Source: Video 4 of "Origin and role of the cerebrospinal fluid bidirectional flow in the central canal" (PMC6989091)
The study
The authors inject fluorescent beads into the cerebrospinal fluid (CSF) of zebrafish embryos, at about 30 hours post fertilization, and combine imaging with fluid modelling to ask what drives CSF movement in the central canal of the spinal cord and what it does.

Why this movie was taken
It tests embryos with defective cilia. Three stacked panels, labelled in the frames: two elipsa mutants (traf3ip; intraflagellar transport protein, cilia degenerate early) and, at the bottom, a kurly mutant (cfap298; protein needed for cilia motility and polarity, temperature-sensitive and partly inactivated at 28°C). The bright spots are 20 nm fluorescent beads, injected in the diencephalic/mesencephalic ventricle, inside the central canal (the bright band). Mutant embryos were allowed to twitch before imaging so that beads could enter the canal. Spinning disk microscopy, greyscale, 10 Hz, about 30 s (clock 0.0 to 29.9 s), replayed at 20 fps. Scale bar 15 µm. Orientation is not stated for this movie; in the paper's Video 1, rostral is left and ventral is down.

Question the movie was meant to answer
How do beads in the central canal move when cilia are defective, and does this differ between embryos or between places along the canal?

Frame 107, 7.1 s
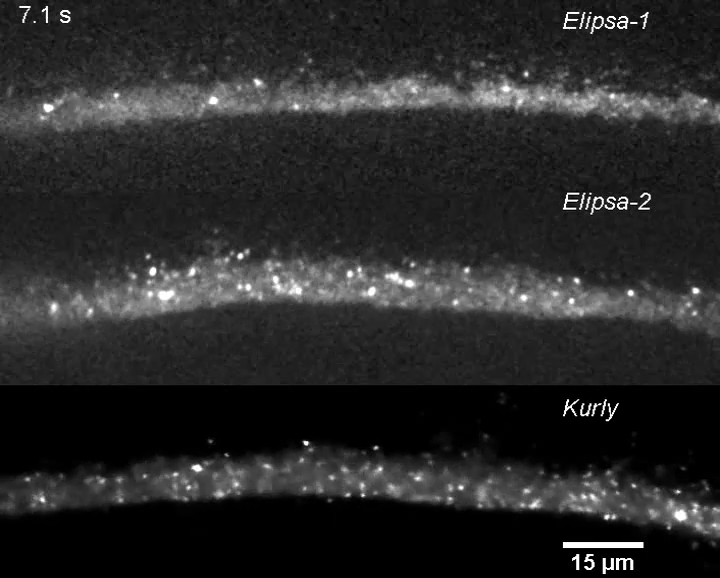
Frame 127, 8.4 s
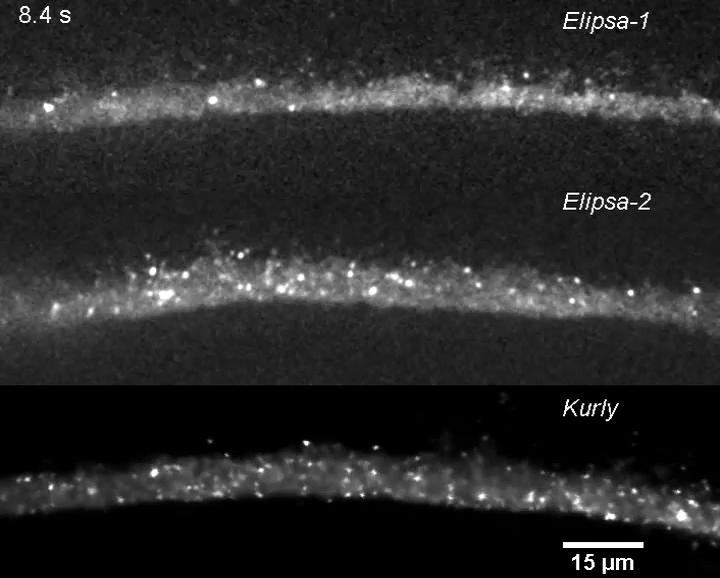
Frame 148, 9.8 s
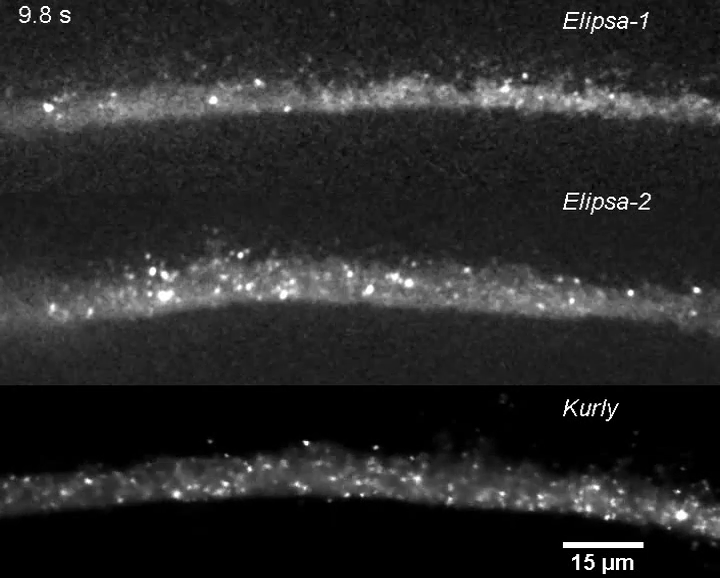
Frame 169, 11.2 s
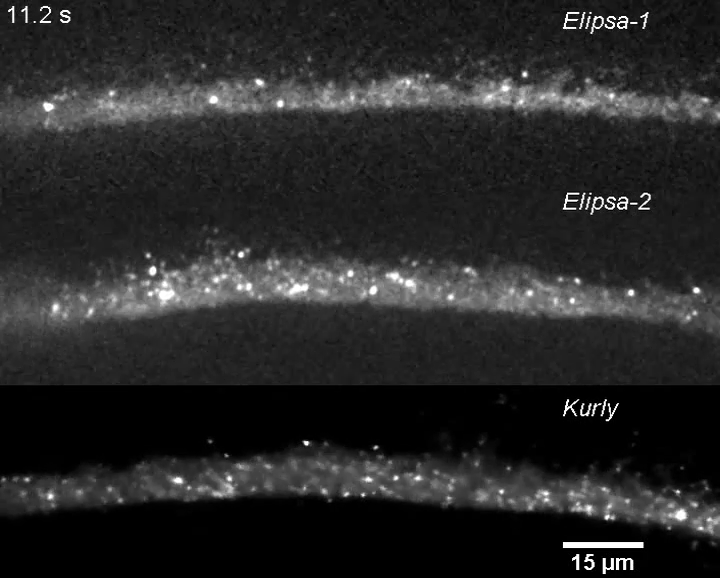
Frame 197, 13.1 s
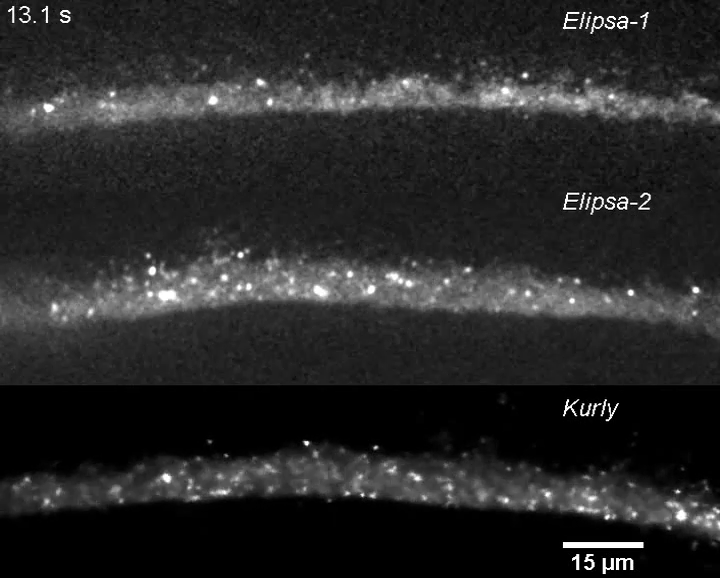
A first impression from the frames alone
Short local surges and cross-lumen jumps above mean stream speed. Seen (earlier tracking): the cluster reaches about 7–9 µm/s around 8 s and 9–10 s, surges again around 20.6 s and 24.1–24.4 s, and rises about 2 µm within 0.2 s near 22.7–23.8 s. Neighbouring beads average 1–2.5 µm/s and wall spots stay fixed. Inference: a large particle should diffuse less than small beads, so a smooth steady profile plus diffusion may not be enough. Individual cilia, beating intermittently or sweeping local vortices, could kick it. Passing through a thin fast layer is an alternative.

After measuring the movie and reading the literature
Bright bead clump lurches near kurly canal floor
In one zebrafish embryo with weakened cilia, a single large clump of beads is simply carried along the roof of the spinal canal but lurches in changing directions near the floor, more than a simple steady flow plus random jiggling gave in simulations; what pushes it was not seen.

Two needed tests are missing. The revisit comparison was not run on other clumps or in wild type, and neither cilia nor depth can be seen here. The one test of a shared push, whether neighbours surge with the clump, came out negative. The result therefore concerns one clump in one embryo, and its cause is open.

The clump stays in view for 30 s. After removing repeated frames I followed it through 300 images. It idles near the upper wall for 7 s, runs left, drops to the floor, and then wanders in loops and reversals. All five of the reader's episodes are real. The rise near 22.8 s covers 2.0 µm in 0.2 s and is visibly smeared.

Of ten fast events, three are ordinary transport along the upper wall: 5 of 63 other passes there were as fast, and small beads streak left at 8-10 µm/s in that band. The reader set peaks against averages. Wild-type single beads also reach 15-20 µm/s in the paper's histograms, against mean extremes near 4.8.

Seven of ten events lie in or cross the lower half, where the clump exceeds 8 µm/s in 18-34% of windows. None of 177 other tracked passes matched them, though my linking misses fast beads and streak detection does find fast ventral ones, more of them elsewhere in the canal. Its velocity at one place changes between visits by 3.9 and 2.5 µm/s rms. A simple steady recirculating flow with diffusion up to 1.0 µm²/s reached neither value in any of 60 runs at each of six settings; at 1.5, one run in 60 reached the second. The clump's own diffusion is 0.1-0.6, depending on method and phase. Against unsteadiness, position alone predicts part of its motion (r about 0.4).

That the lower wall is ventral is inferred from the flow directions and Video 1. Irregular pushes or contact by remaining cilia would fit: the paper shows unrepeatable beating in wild type and says a few cilia stay motile in kurly. A steady three-dimensional vortex, with the clump changing depth, fits about as well and explains the silent neighbours better. Bright elipsa tracks seldom go this fast (0.4-0.6%; all mobile tracks 1.3-2.1%), and bright wild-type ones do (8.8%), which is consistent with cilia-driven flow but tests nothing about kicks.

The paper already reports recirculation in this movie. What remains is one clump whose lower-half motion is not a simple steady planar flow plus diffusion. Fast imaging of cilia and clump together, with depth, would decide.

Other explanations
1. Steady three-dimensional recirculation, the clump changing depth: about 45%. For: mean vertical flow alternates in sign along the canal, up to about 2 µm/s; near the floor by the clump, streaks run both ways; the paper predicts vortices from sparse cilia; neighbours do not surge together. Against: nothing specific; a single plane cannot exclude it.
2. Steady 2D profile plus diffusion: about 10% as the full account. It fits the 3 dorsal events: 5 of 63 other passes at those places were as fast (2 of 31, 1 of 11, 2 of 21), and dorsal streaks at 8-10 µm/s are common (822 detections, 38 shuffled). It did not match lower-half events in one simple simulated flow, and smooth injected motion gave at most 6.7% fast windows against 13.8%.
3. Tracking error, peak switching in a lobed, saturated clump, or dropped frames: about 5% for the main events. Repeats removed, frames inspected, injection control mostly passed. Single steps of 18-22 µm/s at 10.8, 11.3 and 15.6 s may be inflated.
4. Twitch or drift: rejected; regional speed of other beads is flat at 2.6-4.3 µm/s and stuck spots make straight vertical kymograph lines.

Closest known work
Nearest opened: PMC6989091 (source). Same movie, recirculation in kurly and irregular cilia already reported; left as new is only that one clump's lower-half motion is inconsistent between revisits. PMC6143598 (passages opened): central canal beads show 'complex dynamics with local vortices', cilia move most ventrally, cfap298 mutants transport beads poorly; no bursts in the passages read. PMC5510807 (opened in part): 4.5 µm beads move fastest nearest airway cilia; straight trajectories were selected and mean speeds modelled. Abstracts only: PMC5845650 (airway mixing model), PMC4980428 (3D flow in Kupffer's vesicle), PMC10617989 (Reissner fibre and ciliated cells). Six searches were run; absence in print is not established.

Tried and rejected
Needed tests. Run: speed by height, place-matched passes and neighbour correlation (16), tracking-free streaks (23), tracker injection control (24), revisit against simulation (30). Came out against or unsupportive: neighbour correlation; 3 of 10 events explained by the ordinary dorsal stream; fast ventral streaks commoner elsewhere. Not run, call budget spent: revisit test on other clumps in kurly and in WT. Cannot be run from this movie: cilia imaging, depth, faster sampling. Also rejected: twitch, and duplicate-frame artefact. Pair correlation among other beads is at most about 0.1 at 1-2.5 µm, against -0.04 to 0.02 at a 5 s shift, and absent beyond 4 µm, so the neighbour test has little power. At 2 µm radius only 52 windows had a neighbour. Checks were failed scripts, rerun.

